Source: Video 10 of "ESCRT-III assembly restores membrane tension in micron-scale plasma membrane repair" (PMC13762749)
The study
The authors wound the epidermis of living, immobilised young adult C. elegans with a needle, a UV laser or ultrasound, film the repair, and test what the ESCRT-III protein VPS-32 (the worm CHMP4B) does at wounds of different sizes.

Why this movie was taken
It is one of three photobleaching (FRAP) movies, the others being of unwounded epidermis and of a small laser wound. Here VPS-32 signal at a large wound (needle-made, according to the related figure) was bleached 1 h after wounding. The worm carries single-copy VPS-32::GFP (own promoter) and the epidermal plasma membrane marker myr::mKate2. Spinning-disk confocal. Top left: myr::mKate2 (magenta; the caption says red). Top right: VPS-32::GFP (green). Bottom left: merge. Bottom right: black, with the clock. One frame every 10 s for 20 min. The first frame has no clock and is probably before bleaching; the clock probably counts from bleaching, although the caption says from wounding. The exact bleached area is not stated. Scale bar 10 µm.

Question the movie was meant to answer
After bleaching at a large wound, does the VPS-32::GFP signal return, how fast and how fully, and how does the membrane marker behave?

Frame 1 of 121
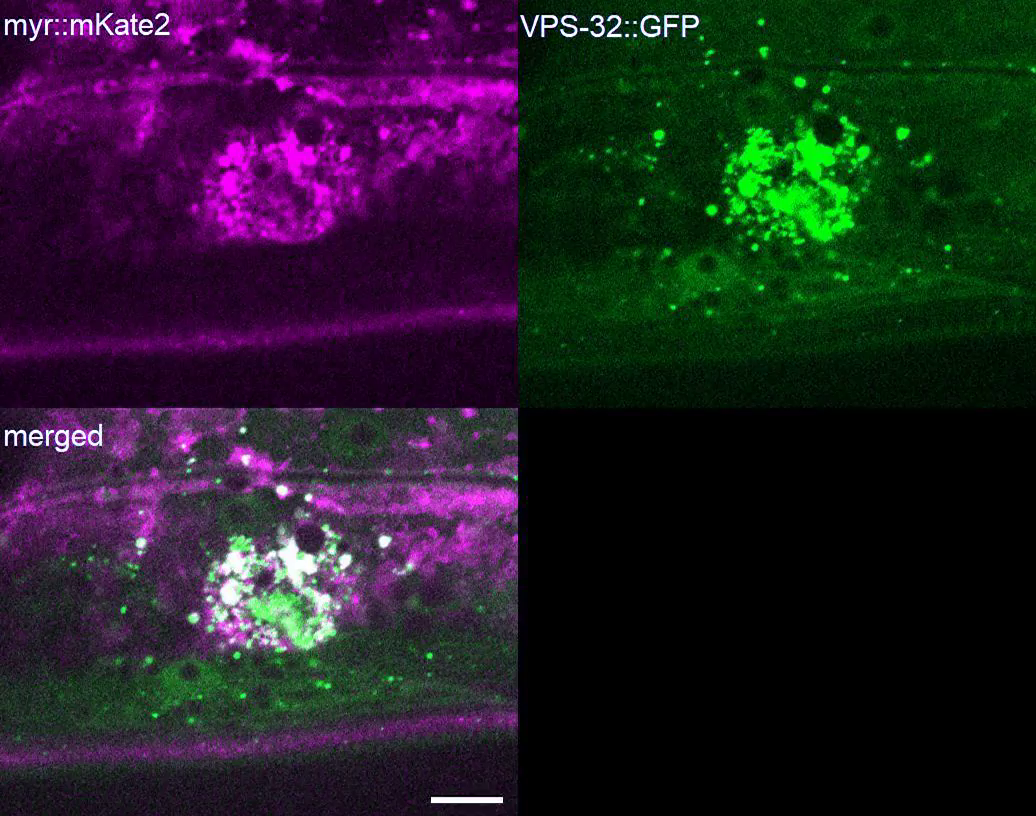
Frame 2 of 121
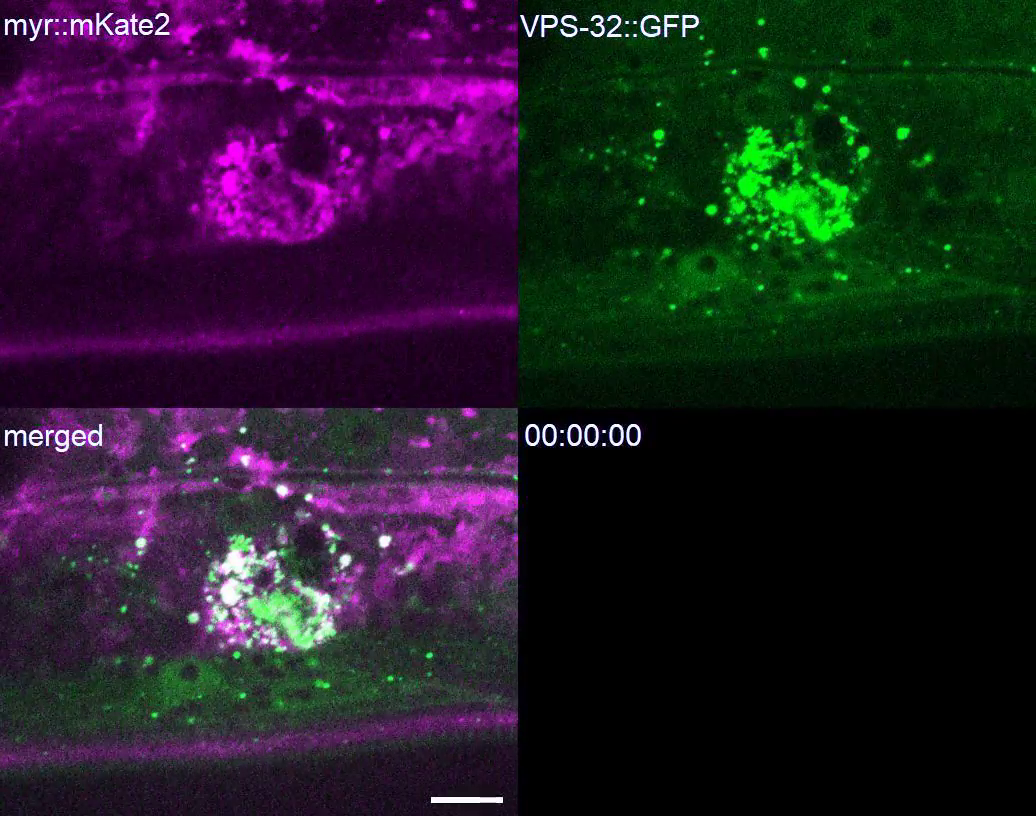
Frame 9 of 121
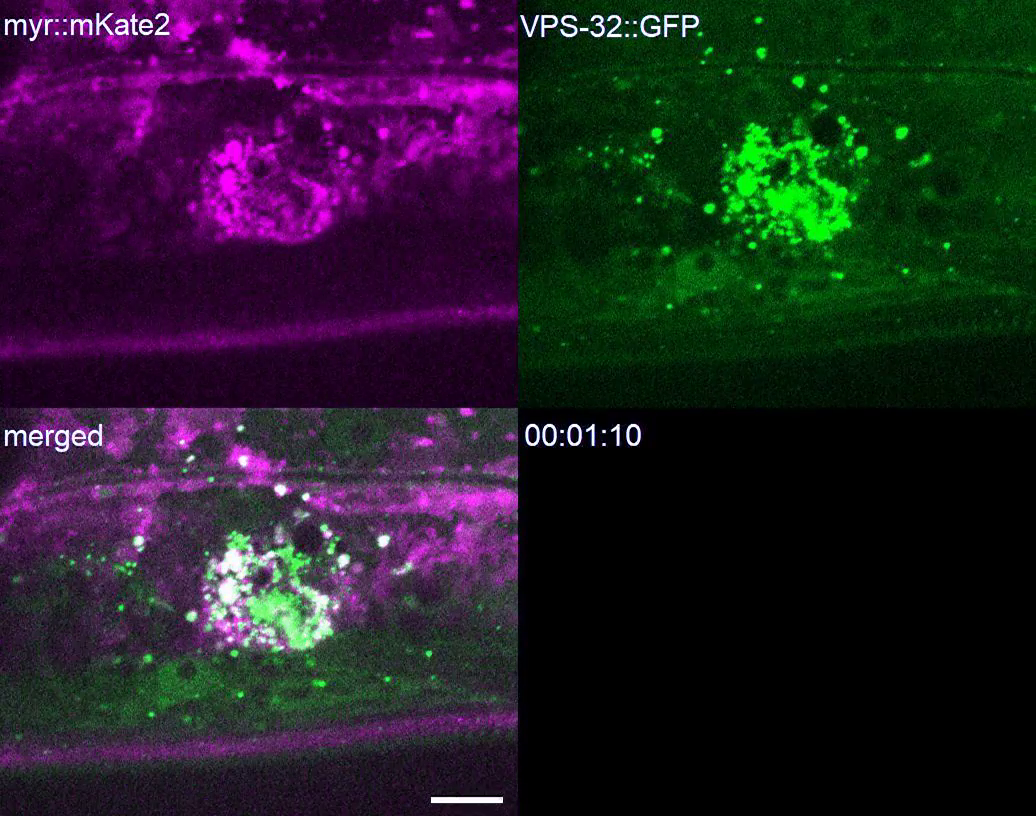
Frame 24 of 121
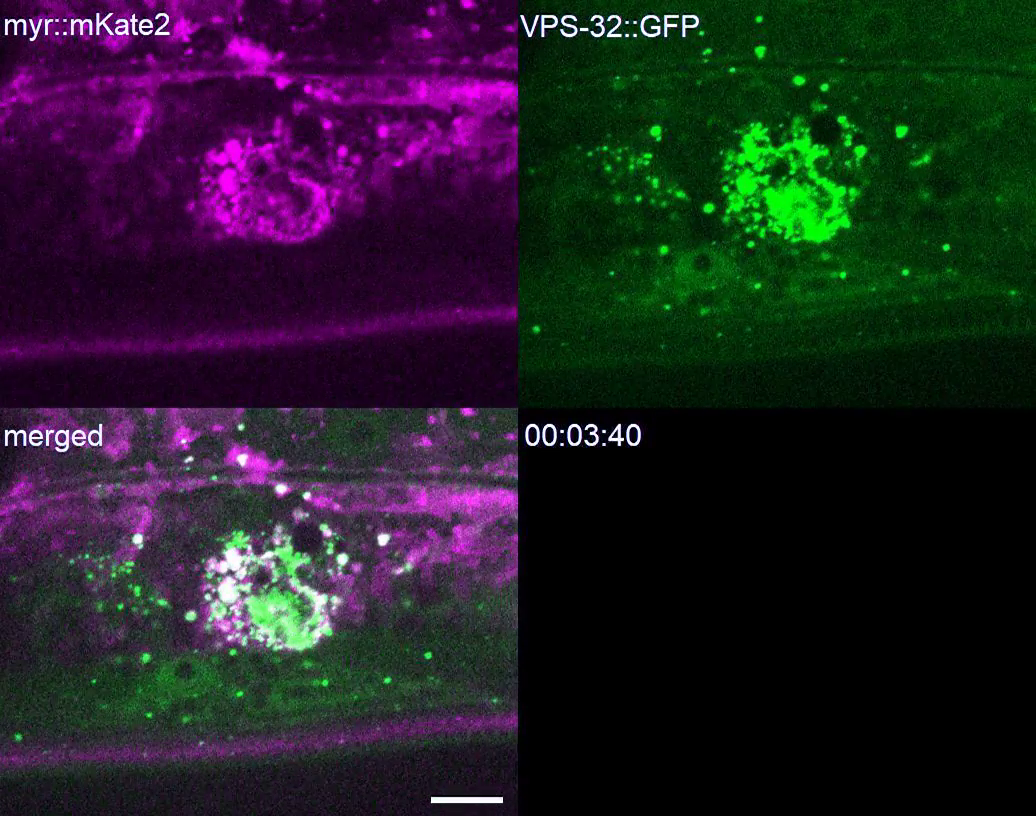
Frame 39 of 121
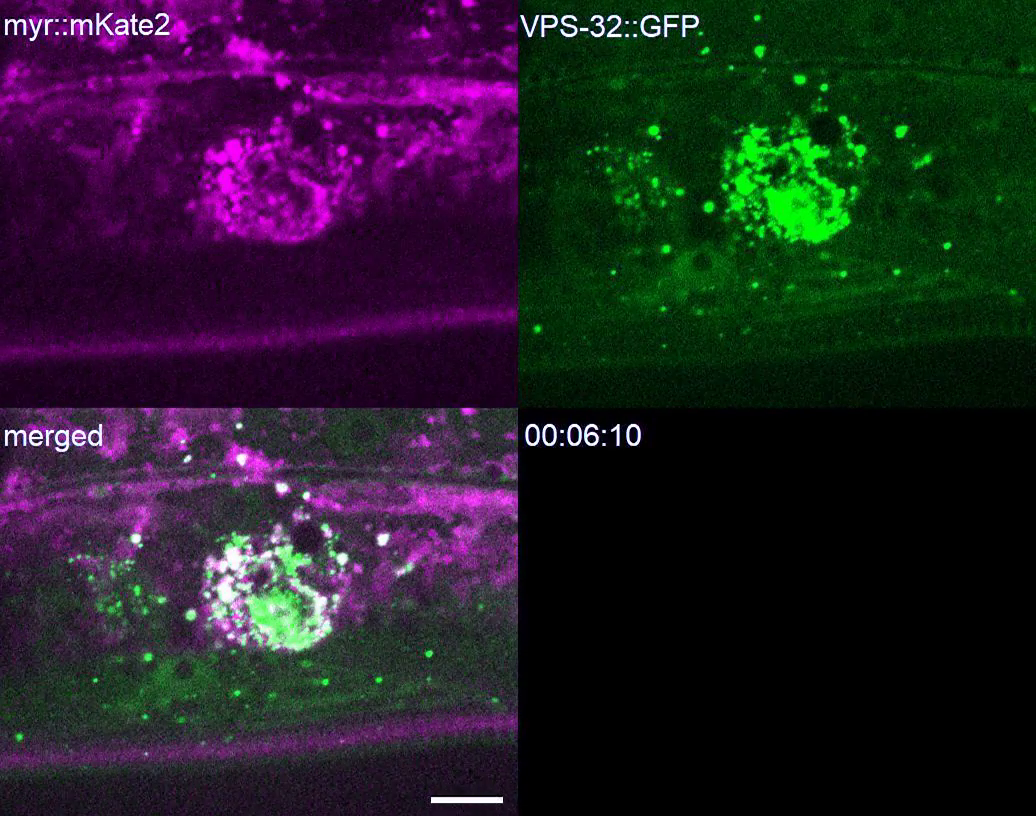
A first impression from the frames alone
VPS-32-rich, membrane-marker-poor core that becomes more solid. From the first frame the core is VPS-32-dominated in the merge while most other clumps carry both markers. Its gaps close mostly by about 6 min without matching myr::mKate2 gain. ESCRT-III normally assembles on membrane. Inference: the core could coat internal membrane lacking the myristoylated marker (endosomes, ER, nuclear envelope), be a dense polymer or condensate-like store of VPS-32, or be material trapped in the wound plug. The core was not bleached, so the fast exchange measured elsewhere need not apply to it.

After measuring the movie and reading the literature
VPS-32-rich, membrane-marker-poor core at one large wound
At one large wound in worm skin, a dense area of the repair protein VPS-32 carries less membrane marker than nearby clumps and fills in over about ten minutes; the cause is untested, and such an area was absent from the one other needle wound that could be checked.

Two things first. The predicted maturing of the core was tested and did not show: its ratio of VPS-32 to membrane marker stays at 1.66-1.76 for 20 min. And a compact core was seen in 1 of 1 large-wound FRAP movie and 0 of 2 other two-colour large-wound movies. The tests that would settle its nature (z-stacks, bleaching the core, organelle markers) cannot be run on these files.

The observation itself is sound for this one wound. On the inner side of the patch, VPS-32 is rich and marker is low: among unclipped pixels the ratio is about 1.7, against 1.05-1.14 in nearby clumps, at six of six times. The core is not membrane-free; its marker signal is about three times background. Gaps in it fill, three quarters by 6 min and 90% by 10 min. Total core green rises 8.5%, clipped, while the whole patch falls slightly, so some of the filling may be movement. Marker in the whole core rises 13% while the far field falls 12%. The core was not bleached, and focus and registration checks are clean.

The ordinary account is that VPS-32 comes first and marked membrane follows. VPS-32 leads in 2 of 2 movies, by roughly 17 and 21 min, though clipping makes the lag approximate. Both wounds pass through a VPS-32-rich state. In the laser wound this still holds at 60-80 min, with inner ratios of 3.1 to 2.5 against 1.3 to 1.2 in clumps. In the needle wound it is over by about 35 min, and by 60 min the inner zone is lower than the outer, 0.84 against 0.94. So at the age of our core, 1 of 2 wounds agrees. I keep this account as the most likely, at about 40%, but cause is untested. A stable second assembly, marker-poor internal membrane, or a depth effect remain open.

The paper already titles Fig. S3 'VPS-32 assembly precedes and is independent of vesicle recruitment' and gives a sequential model. It calls build-up of VPS-32 and myr::mKate2 concurrent. I found no core described, but Fig. 3G could not be opened. The nearest paper is therefore the source itself. What is left is one core and an estimated marker lag in two movies: a modest lead.

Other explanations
(a) VPS-32 on internal membrane lacking the marker, about 18%. For: stable ratio over 20 min. Against: the text says Golgi, early and late endosome markers do not substantially colocalise. ER, lysosome and nuclear envelope were not seen tested in the passages read; co-imaging cannot be run here.
(b) Dense polymer or condensate-like store with little membrane, about 15%. For: stable high ratio, filling with little marker gain; ALIX condensates hold CHMP4 in vitro. Against: core mKate2 is about three times background; the authors argue against cytosolic aggregation. Bleaching the core, the direct test, was not done.
(c) Out-of-plane membrane, thick-plug blur or different tissue depth, about 20%. For: whether the displayed image is one plane or a projection is not stated; Methods describe 0.5 µm Z-sections. Against: the dark hole inside the same band stays at GFP 123-137; steady sharpness and structure. Z-stacks are not available, so it stays open.
(d) Dead or trapped plug material, about 7%. Against: filling over minutes in mainly one channel.

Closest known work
Nearest: PMC13762749 (source; opened). Same strain and wounds, VPS-32 before vesicle recruitment, overlap with the marker. What is left as new: one core with an unclipped ratio of about 1.7 against 1.1, filling within 10 min, and an estimated lag of 17-21 min behind myr::mKate2 in two movies.
PMC10176212 (opened, excerpts): same wound model; PH::GFP and myr::mKate2 rise together from 15 min to 3 h; no ESCRT-III imaging in the excerpts.
PMC13374510 (opened, excerpts): human cells; annexin plug first, ESCRT-III later; a sequential repair but ESCRT-III is the late part.
PMC10348681 (opened, excerpts): ALIX condensates holding CHMP4 in vitro; a precedent for rival (b), in cell division.
PMC6491720, PMC13486606: abstracts only.

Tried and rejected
Contrast as a GFP clipping artefact: rejected with unclipped pixels. Filling as FRAP recovery: rejected, no bleach step. Panel misregistration: rejected. Whole-field focus jump: not supported, though slow tissue deformation exists (left patch up to 2.5 px). Membrane-free core: rejected. My first version said V7 supported a VPS-32-rich zone: withdrawn for comparable age, since V7 goes the other way by 50 min. 'Without matching mKate2 gain' is true of gap pixels, but the whole core gains 13%. An automatic V7 hole trace gave two usable frames and was not used.

